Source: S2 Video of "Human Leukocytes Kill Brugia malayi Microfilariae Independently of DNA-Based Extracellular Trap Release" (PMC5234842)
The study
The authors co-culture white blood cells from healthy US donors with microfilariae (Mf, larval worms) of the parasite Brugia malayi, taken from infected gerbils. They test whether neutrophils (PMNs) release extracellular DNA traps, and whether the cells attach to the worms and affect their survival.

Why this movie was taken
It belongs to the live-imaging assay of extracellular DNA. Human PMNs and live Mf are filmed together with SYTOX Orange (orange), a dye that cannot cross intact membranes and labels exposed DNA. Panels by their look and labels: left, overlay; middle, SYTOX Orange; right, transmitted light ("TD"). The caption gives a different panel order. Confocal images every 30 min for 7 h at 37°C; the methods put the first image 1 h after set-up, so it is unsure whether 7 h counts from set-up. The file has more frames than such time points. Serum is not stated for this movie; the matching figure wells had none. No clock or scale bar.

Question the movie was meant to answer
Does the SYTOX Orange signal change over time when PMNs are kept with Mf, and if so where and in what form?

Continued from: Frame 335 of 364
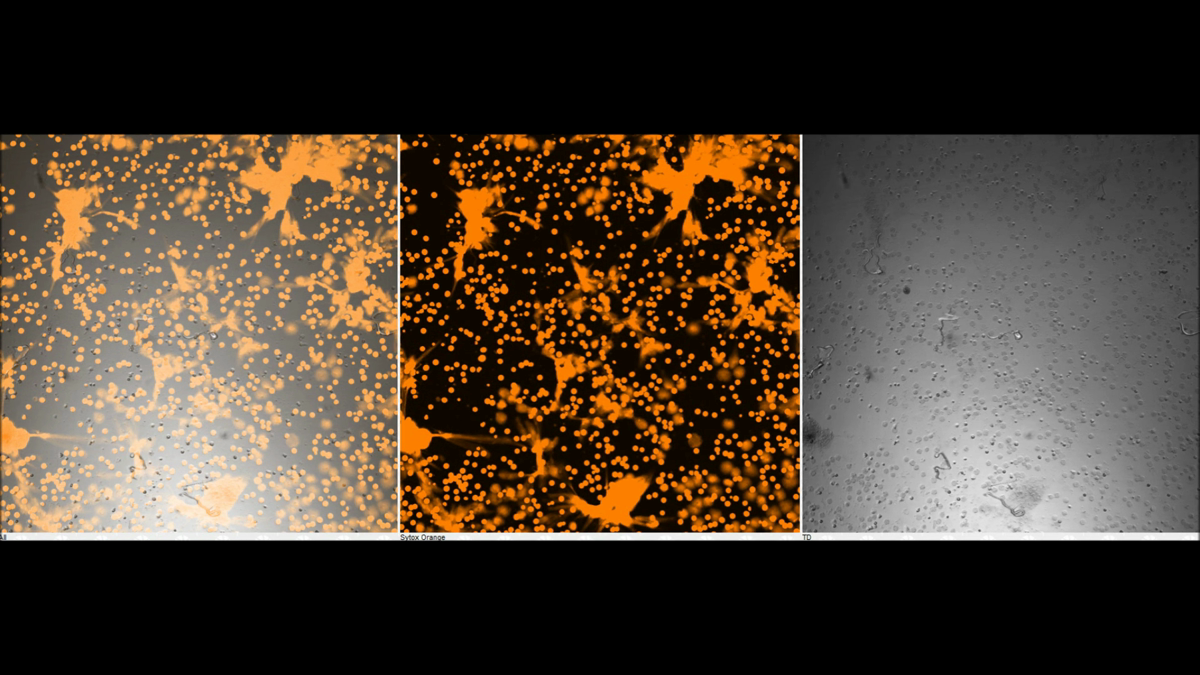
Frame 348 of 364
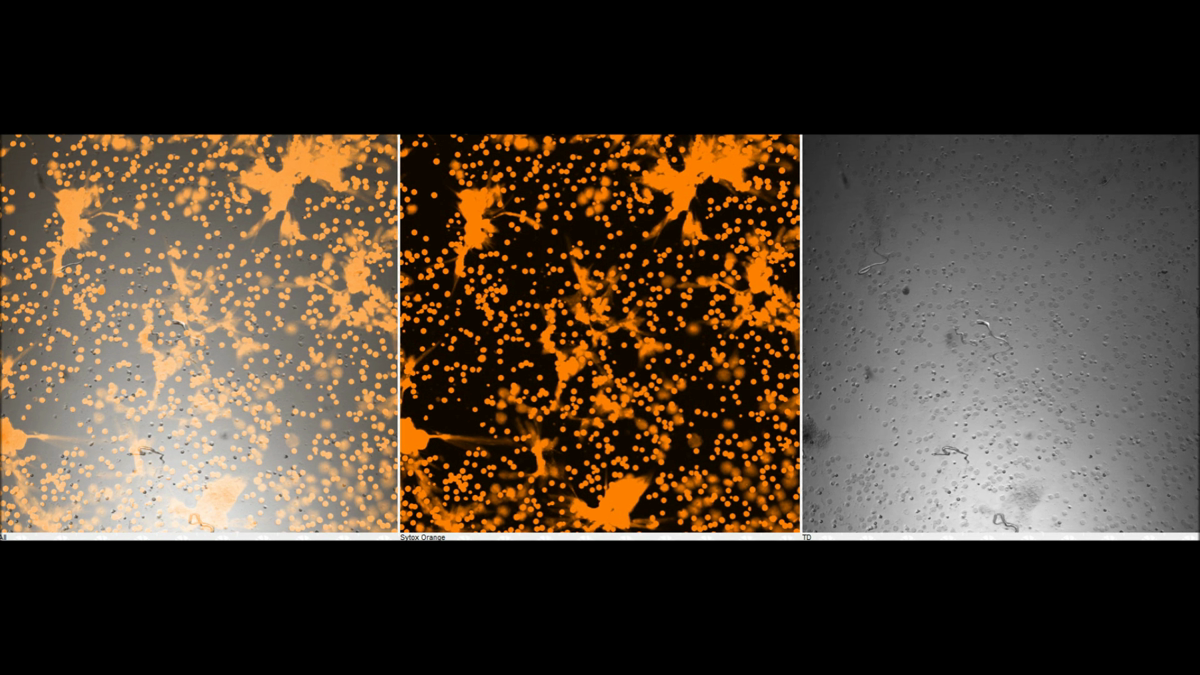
The neutrophil DNA near the centre is consolidating into a larger branched network, in a single step followed by an unchanged stretch. The central clump's upward arm thickens into a knotted column, while the newer star-shaped mass above spreads into connected branches with gaps between them. A worm now lies bent in the space between the column and these branches, without a continuous DNA coat. It probably swept cells and sticky chromatin together as it moved, although local release or a focus change could also contribute.

The long tether and its star barely change even though the worm at the star takes a new posture, which again suggests that this DNA is also held elsewhere. At the lower clump, a worm now projects beyond the DNA mass, whose outline has reshaped. The worm seen above the near-edge aggregate is gone, but the thin strand there remains, so that DNA does not need the worm to stay extended. Most isolated SYTOX-positive cells hold still, and several worms remain motile.

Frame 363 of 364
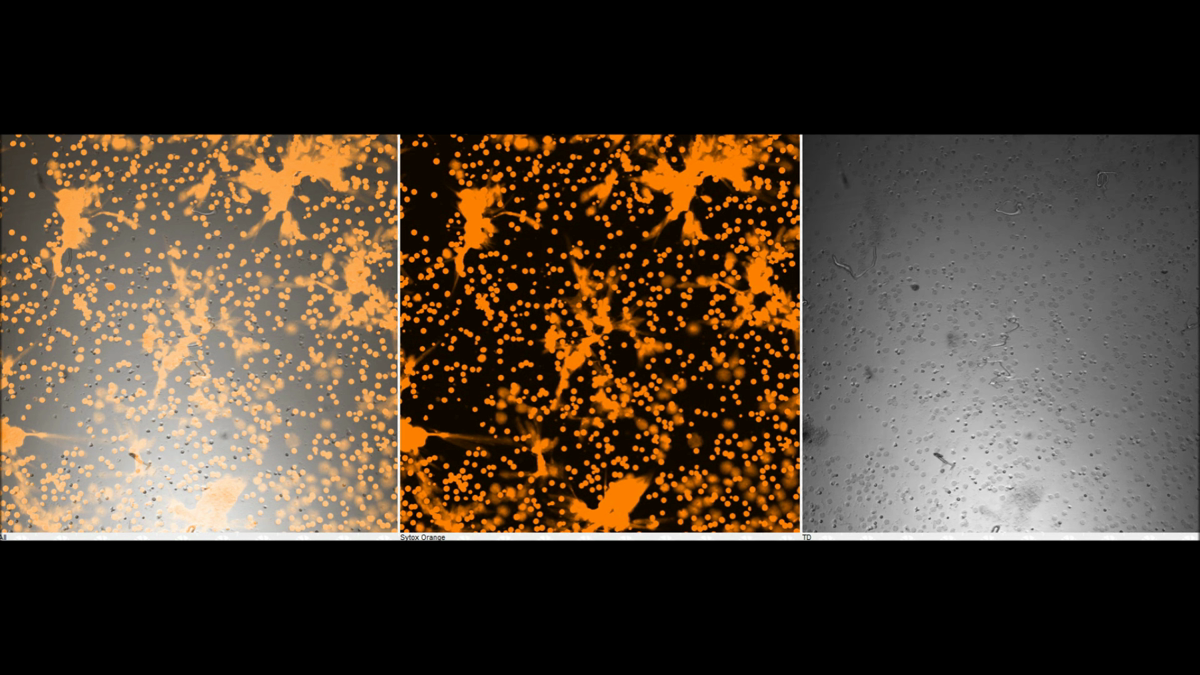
The worms are still gathering neutrophil DNA at this last time point, in a single step followed by an unchanged stretch. In the central network, the lower clump now joins the branches above through a thick diagonal band, while the knotted column separates into a compact, finely spiked cluster. A worm lies within this region, so it has probably pulled sticky chromatin from one attachment to another. Beside the upper-edge mass, blurred labelled cells become an elongated smear next to a newly visible worm. Below the upper-corner aggregate, a few neighbouring cells bunch into a small clump where a worm lay close by before; local release or focus could also contribute.

The long tether and its star hold. Most isolated SYTOX-positive cells are now pale discs that barely change, while scattered small, refractile cells still exclude the dye. Worms take new postures without continuous coats. Across the movie, exposed DNA thus went from compact spots smaller than the cell to broad discs filling it, and, where worms moved, to strands and networks, without visibly stopping the worms overall. Whether these are true traps still needs protein markers.

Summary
Neutrophils became permeable, their DNA then swelled in place, and moving worms gathered DNA into networks. The file holds 30 distinct images. At the stated 30 min they would span 14.5 h; fitted into 7 h they would be about 15 min apart. The movie cannot decide, so I give frames.

At first about 150 bodies carried SYTOX; by frame 17 about 1,000 did, and new dye entry was nearly over by frame 51. Most signals began as compact spots smaller than the cell. Single cells then widened at different times into broad discs, typically six or seven images after first labelling, while losing their refractile look in transmitted light. Discs were about a tenth of the round bodies at frame 39, a third at frame 86, half at frame 124 and three quarters at frame 195, then levelled off. From frame 101, DNA was drawn into strands beside worms; by frame 137 a clump travelled with one. Bridges formed by frame 180, long tethers from frame 256, and branched networks grew until the end. Worms still changed posture, so their movement probably gathered sticky DNA, with fresh release a possible contributor.

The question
Yes: SYTOX signal increases and changes form. The movie answers this descriptive question clearly, but only partly addresses trap release. Frame 1 shows scattered spots; frame 86 shows widespread rounded bodies, many far from visible worms. Frames 101–180 add strands, travelling clumps and bridges, mostly near worms; frames 279 and 363 show large branched aggregates and tethers. Many signals stay rounded and isolated, some small refractile cells still exclude the dye, and no worm gains a continuous coat.

The extended forms favour released, cohesive chromatin, but necrotic DNA could behave similarly without trap-protein staining. Without a neutrophil-only well, the movie cannot show that worms trigger release. Saturation prevents measuring DNA amount.

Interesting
1. Worm movement may build the networks. Clumps travel with worms and loose patches become spiked (frames 137, 316). In the paper's other movie, at 16 h, several worms are held together at stained DNA masses while their free parts still move. With the dog heartworm, dead larvae were entrapped less than live ones although they still induced traps [PMC5951940]. I am fairly confident about redistribution, less about how much release adds. Compare live, paralysed and dead worms, with DNase and faster imaging.

2. The DNA may act as an anchored, yielding tether. Between frames 256 and 301 one strand lengthens by about a third as its aggregate pulls away, while its star-shaped end stays put. Confidence is moderate, because focus and worm position also matter. Z-stacks, bead tracking and timed DNase could test this.

3. Membrane failure comes before swelling, even far from worms. In PMA-driven trap release, chromatin fills the cell before the membrane ruptures [PMC6138659], so many of these discs may be necrotic or follow another route to release. A soluble worm product, earlier contact or spontaneous death could each start it; confidence in any one is low. Compare neutrophils alone, worm-conditioned medium and worms behind a permeable insert, tracking each cell's dye entry and swelling alongside elastase and citrullinated histone.

